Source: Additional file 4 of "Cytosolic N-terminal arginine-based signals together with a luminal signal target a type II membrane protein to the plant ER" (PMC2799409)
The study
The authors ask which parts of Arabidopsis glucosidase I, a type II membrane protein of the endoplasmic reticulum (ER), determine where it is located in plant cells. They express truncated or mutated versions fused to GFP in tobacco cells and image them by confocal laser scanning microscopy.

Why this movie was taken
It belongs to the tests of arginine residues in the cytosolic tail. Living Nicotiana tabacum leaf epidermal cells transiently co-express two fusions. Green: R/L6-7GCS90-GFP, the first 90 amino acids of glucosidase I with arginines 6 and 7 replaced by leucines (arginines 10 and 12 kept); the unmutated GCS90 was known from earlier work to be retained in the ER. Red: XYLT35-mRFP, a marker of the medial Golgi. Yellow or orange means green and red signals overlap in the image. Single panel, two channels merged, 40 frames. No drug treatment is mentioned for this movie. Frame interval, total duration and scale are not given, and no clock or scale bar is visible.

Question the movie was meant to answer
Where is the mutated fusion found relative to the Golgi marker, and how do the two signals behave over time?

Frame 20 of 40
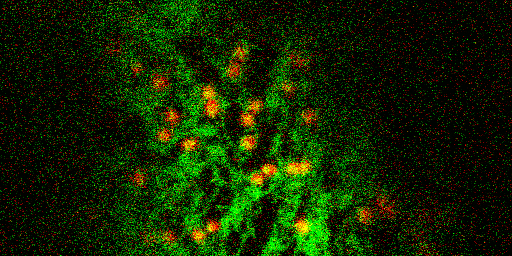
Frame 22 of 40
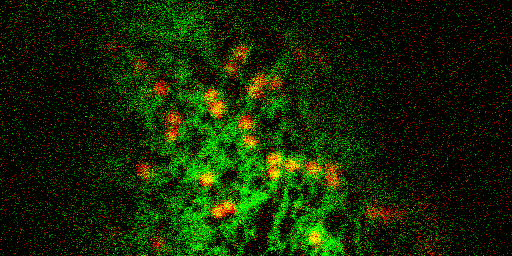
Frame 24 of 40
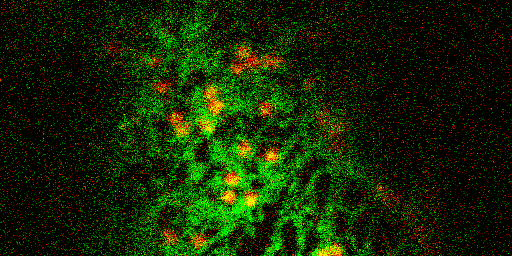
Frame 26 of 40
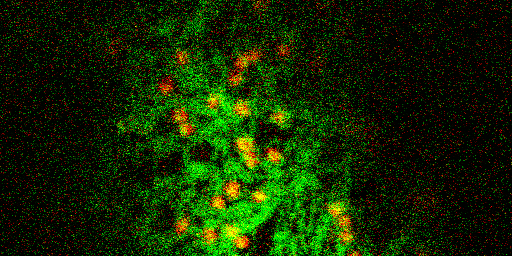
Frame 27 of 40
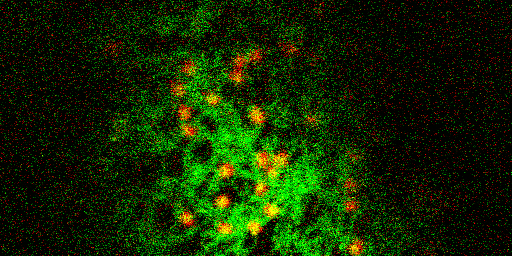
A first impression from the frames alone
Departing Golgi groups leave aligned ER strands behind them, as if stacks tow membrane. Seen: a group is compact in frame 19. In frame 20 it stands higher as two pairs, and a thick GFP-labelled strand runs down the vacated path, ending close to the left pair. By frame 22 several near-parallel strands lie below the row of stacks. A similar sequence recurs around frames 27-32: lower stacks move up and outward, and the membrane behind them becomes oblique strands with elongated gaps. Established: stacks can be physically attached to ER tubules in other leaf cells, and actin-myosin also shapes plant ER. Inference: the earlier notes treat alignment as a shared track, but strands that form behind the stacks also fit tethered stacks drawing out sheet or mesh. Shared actin bundles or streaming remain equally possible.

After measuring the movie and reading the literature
ER strands behind Golgi groups: towing unproven
In one leaf cell, parallel strands of the ER lie behind two departing Golgi groups, but similarly oriented strands were already there beforehand, and a weak trend for membrane to line up along a Golgi stack's last step is not enough to show that stacks pull it.

What is missing comes first. Towing needs strand tips followed on individual stacks, an actin marker, and a drug or motor test. None can be done with this movie: groups jump farther between frames than the spacing of neighbours, and there is one cell, no clock and no second movie. My strand-tip test failed its positive control and is withdrawn.

What is seen is mostly as the first reader described. Between frames 19 and 20 a compact Golgi group becomes two higher pairs, with a thick ER strand below the left pair; by frame 22 near-parallel strands lie below the row. ER alignment in the lower cortex beats a shuffled-pixel null in 36 of 40 frames.

That number also weakens the story: alignment is the usual state here. It was present in 4 of 4 frames 14-17, before the first group left, and the later strand field was more aligned in frames 16-17 than in 20-22. Only in the second of the two episodes does alignment clearly rise after departure, from 0.27 to about 0.42 between frames 27 and 28. Local alignment is no stronger at recently vacated sites than where no stack had been (0.310 against 0.317; higher in 11 of 36 frames).

Two results go against a simple dismissal. First, strand direction at vacated sites leans along the stack's last step (52 of 94 sites, mean 0.074, p=0.003), but not a frame before the stack is seen there (0.015); vacated sites exceed target sites in 42 of 66 moves (clustered p=0.028). The size depends on the red mask and linking, with p from 0.03 to 0.24 for two-way links. Second, my earlier preference, stacks and ER on shared tracks, did poorly: ER at the site about to be entered shows no alignment with the coming step (44 of 88, p=0.49).

I therefore favour general remodelling of a busy cortex (about 55%), with towing or combing of some ER by tethered stacks a live minority reading (about 20%). Mechanism is inferred throughout.

The paper uses this movie to say that punctate structures and Golgi move together along the ER. Figures 4-7 and 10 show no strand formation; Figure 5E shows the same two fusions as a still. Laser-trapped Golgi bodies already showed ER following in 41 of 45 control cases (PMC5853478), and Golgi-driven ER movement has been proposed and limited by BFA results (PMC5216105). What remains new is at most a weak directional lean in one cell.

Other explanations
1. Tethered stacks draw out or comb ER, contributing to some moves: about 20%. For: the direction and timing results above; a synthetic faint trail behind half of the moves gives 0.106-0.143 in the same two-way link set, against 0.085 real. Against: 0.051 with a looser red mask (p=0.08), 0.051 with looser mask plus strict links (p=0.24), 0.101 with strict links alone (p=0.038); no change 16 px behind (p=0.16) and no behind-versus-ahead difference (p=0.33); no extra coherence at vacated sites.
2. Shared actin or ER tracks used by stacks (my earlier favourite, now lowered): about 15%. For: the paper describes stacks moving along ER tracks. Against: ER at the site about to be entered is not aligned with the coming step (0.007; 44 of 88 positive; p=0.49). One weak hint for it: 16 px ahead before the step, 0.044 +/- 0.018 with forward-only links.
3. Selection, masking or focus: about 10%. For: forward-only linking favoured the vacated site; backward-only gives p=0.08-0.42; links are ambiguous; no z information. Against: the difference keeps its sign in all 24 link and mask combinations of a check.

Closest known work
Nearest: PMC5853478 (opened). Laser-trapped Golgi bodies in Arabidopsis: ER remodelling followed the Golgi in 41 of 45 control and 15 of 53 AtCASP-deltaCC trapping events. Same: membrane following a moved stack. Differs: imposed force, latrunculin B, resolved single tubules. Left as new here: at most a weak directional lean of ER after spontaneous steps, in one cell.
PMC5216105 (opened): review; the hypothesis that Golgi motion drives ER movement was raised by Sparkes et al. 2009b, and ER remodelling persisting after BFA means Golgi cannot be the sole driver. Same idea, no directional measurement in the passages read.
PMC13680970 (opened): ER 'Boosters' speed Golgi and peroxisomes; coupling tested from the ER side.
PMC4033215 (opened): myosin XI and ER remodelling in tobacco; asks whether Golgi and ER dynamics are coordinated.
PMC7322076 (opened): Golgi capture ER exit sites in ER cavities; not strands.
PMC7094074 (opened): ER movement quantification; nothing on Golgi towing in the passages read.
'Grab a Golgi' (Traffic 2009) was not opened; known through citations.

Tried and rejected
Strand-tip test: withdrawn. It failed its positive control: artificial tips placed at every stack were not detected (ends 0.169 against skeleton 0.174), so its null result counts for nothing. In the real data strand ends were slightly nearer stacks (0.175 against 0.161; 27 of 40 frames), which is equally uninformative.
Forward-only linking (p=0.001): rule favoured the vacated site; replaced by two-way links.
Regional stack signal against later alignment (0.57, circular-shift p=0.03): partly slow drift; in frames 11-40 it is -0.45 at lag 2 and +0.46 at lag 4.
Rotating the axis by 45 deg removed the effect (p=0.22), as it should; synthetic trails were found.
Secure tracking: not possible; neighbour spacing is 19.4 px median, 10.8 px at the 10th percentile, and groups jump 20-40 px by eye.
Not runnable here: inert ER marker, actin marker, faster imaging, single-stack trapping, latrunculin B or dominant-negative myosin.

